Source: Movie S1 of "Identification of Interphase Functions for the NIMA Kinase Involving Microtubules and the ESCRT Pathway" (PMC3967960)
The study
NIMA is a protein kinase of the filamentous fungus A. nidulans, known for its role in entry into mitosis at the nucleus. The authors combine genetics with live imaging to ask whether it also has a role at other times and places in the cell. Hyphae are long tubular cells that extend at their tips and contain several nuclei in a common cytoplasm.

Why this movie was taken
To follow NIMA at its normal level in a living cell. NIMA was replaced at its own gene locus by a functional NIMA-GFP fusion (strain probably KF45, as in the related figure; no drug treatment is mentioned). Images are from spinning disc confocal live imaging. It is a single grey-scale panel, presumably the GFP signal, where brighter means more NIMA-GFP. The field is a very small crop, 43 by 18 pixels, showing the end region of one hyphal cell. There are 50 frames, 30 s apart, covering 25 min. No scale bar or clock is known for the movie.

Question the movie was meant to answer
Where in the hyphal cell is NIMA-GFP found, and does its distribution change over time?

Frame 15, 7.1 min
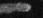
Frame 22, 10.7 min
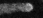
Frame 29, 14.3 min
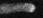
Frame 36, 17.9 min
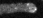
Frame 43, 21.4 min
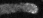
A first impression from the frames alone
A dim core in the NIMA-rich dome lies progressively closer to the side the tip later bends toward. Seen: a NIMA-poor core recurs at 9.7, 10.7, 11.2, 13.3, 16.3 and 17.9 min. In the fixed close-up it starts near or slightly toward the upper flank at 9.7 min. It lies nearer the lower shoulder at each later sighting and is just behind the apical spot at 17.9 min. The shift starts before the bend is obvious (about 12.8 min onward). Established: in filamentous fungi the position of the vesicle cluster (Spitzenkörper) predicts growth direction. Inference: the core may be a vesicle cluster that excludes NIMA. If so, its sideways shift could steer the tip, with cortical NIMA following it or helping to position it. The core is not visible in every frame and changes size, so these may be different objects.

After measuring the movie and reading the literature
Dim tip core does not drift toward bend
In the one cell filmed, dark spots do appear now and then inside the bright kinase-rich tip, but they are no more frequent than dark spots elsewhere in the cell and show no reliable movement toward the side where the tip later bends.

The tests that would settle this, a vesicle marker, z-stacks and more cells, cannot be run on one single-channel movie. What can be tested, the sideways drift, came out unsupported.

Endogenous NIMA-GFP marks the dome of this growing hypha, and the reader proposed that a NIMA-poor core inside it slides toward the side where the tip later turns, perhaps as a Spitzenkörper steering growth. The bend is real, and so is the brightening of the lower side of the dome (frames 20-36: rho with time 0.79 and 0.68).

Dim patches with brighter surrounds can be seen, most clearly in frames 20, 22 and 36. Four of the reader's six sightings pass a 2-level depth, two pass 5 levels. Such patches are ordinary in this cell: holes over 5 levels occur in 11 of 50 tip windows and 16 of 100 shank windows, and relative texture is alike (0.135 and 0.141).

The drift depends on which frames are kept. Six detected holes within frames 20-36 order in the claimed direction (rho 0.77, p=0.07). But if the 18 detected positions are shuffled, some stretch of that length orders as well in 48% of trials, and the real series also has stretches running the other way (-0.82). Holes already lay slightly low in frames 6-13, before any bend, and were central or upper in frames 41-48, when the bend was strongest. Across all 18 there is no trend (rho -0.10, p=0.70). An injected drifting core 20% deep would have been detected in 37 of 50 frames. A fainter or intermittent core remains possible: the interior pattern is not repeated from frame to frame, but that test also missed an injected drifting core, so it is not counted as evidence.

The best explanation is chance dim patches in a low-signal image, framed by an apical rim that becomes lopsided as the tip bends. Which comes first, NIMA asymmetry or bend, cannot be decided from this cell, and what fills the patches is untested.

In the parts read, the source paper reports the NIMA dome, its response to latrunculin and its fall in mitosis, without a core or steering; Fig 5A covers only 0-7.5 min. Movies S2 and S3 show ectopic NIMA comets and cannot test the point. Off-axis Spitzenkörper position during turning is known in Neurospora (PMC6613077), but nothing here identifies the patches as one.

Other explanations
1. Spitzenkörper/vesicle cluster excluding NIMA and steering the tip (about 8%). For: subapical place, a size of 1-2 px, in-window order, and the established link between Spitzenkörper position and growth direction (PMC6613077). Against: no relation to bend in the 18 detected frames; a steady core 20% deep should have been seen in about 37/50 frames. Steering is untested.
2. Intermittent or pulsing vesicle cluster, real in frames such as 20, 22 and 36 but not drifting (about 10%). For: periodic vesicle accumulation and dispersal is reported in A. nidulans (cited in PMC12704382). Against: holes are no commoner in the tip than in the shank.
3. Passing organelle, or a focus change that makes a cortical dome look hollow (about 7%). For: a hollow look is expected for a cortical signal in optical section, and the mean lateral profile 3-6 px behind the tip has a shallow centre dip in frames 1-24. Against as a source of drift: later the profile becomes a gradient brighter on the lower side, not a moving dip. Focus cannot be checked: one plane or projection, no z data.

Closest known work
Nearest opened: PMC6613077 (passages): Neurospora Spitzenkörper moves off-axis at obstacles and is tied to growth direction; same idea as the reader's interpretation, but the Spitzenkörper is imaged directly, in another species, without NIMA. What would be new is a NIMA-excluding core, and that is not established here.
PMC3967960 (opened, parts): apparently the same cell; NIMA dome at growing tips; no core or steering reported in the parts read.
PMC12704382 (opened, passages): Botrytis vesicles form a spheroid or dynamic crescent under the apical membrane, and it says both are documented in A. nidulans; a vesicle marker, not NIMA.
PMC3281053 (opened, passages): A. nidulans MyoE at the Spitzenkörper; no NIMA.
PMC4371639 (not opened; abstract): Candida Spitzenkörper moves across the apex toward contact.
PMC8999480 (opened; only a reference-list hit): nothing on a tip core found.

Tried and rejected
Core locators: enclosed-hole depth (used), ring-versus-disc filter, darkness-weighted centroid, tilt-corrected minimum. The centroid moves toward the UPPER side (rho -0.65 over the movie), because the lower side brightens; it tracks shading and was not counted. The raw minimum position likewise goes to the upper side (rho -0.54 in 20-36) and the tilt-corrected one shows no trend (rho 0.18, p=0.49); both recovered an injected drift poorly below 50% contrast (only the raw one was tested). Automatic peak search found no interior minimum in frames 22, 23 and 27. Frame-to-frame correlation was withdrawn as evidence after its control failed for slow drift. Does NIMA asymmetry lead the bend? Smoothed asymmetry passes its threshold at frame 26 and tip offset at frame 30, but thresholds are arbitrary, level correlation is flat (0.71-0.73 for lags 0 to 8) and bend rate correlates best with later NIMA; no lead claimed. Not possible here: vesicle marker, z-stacks, further cells.

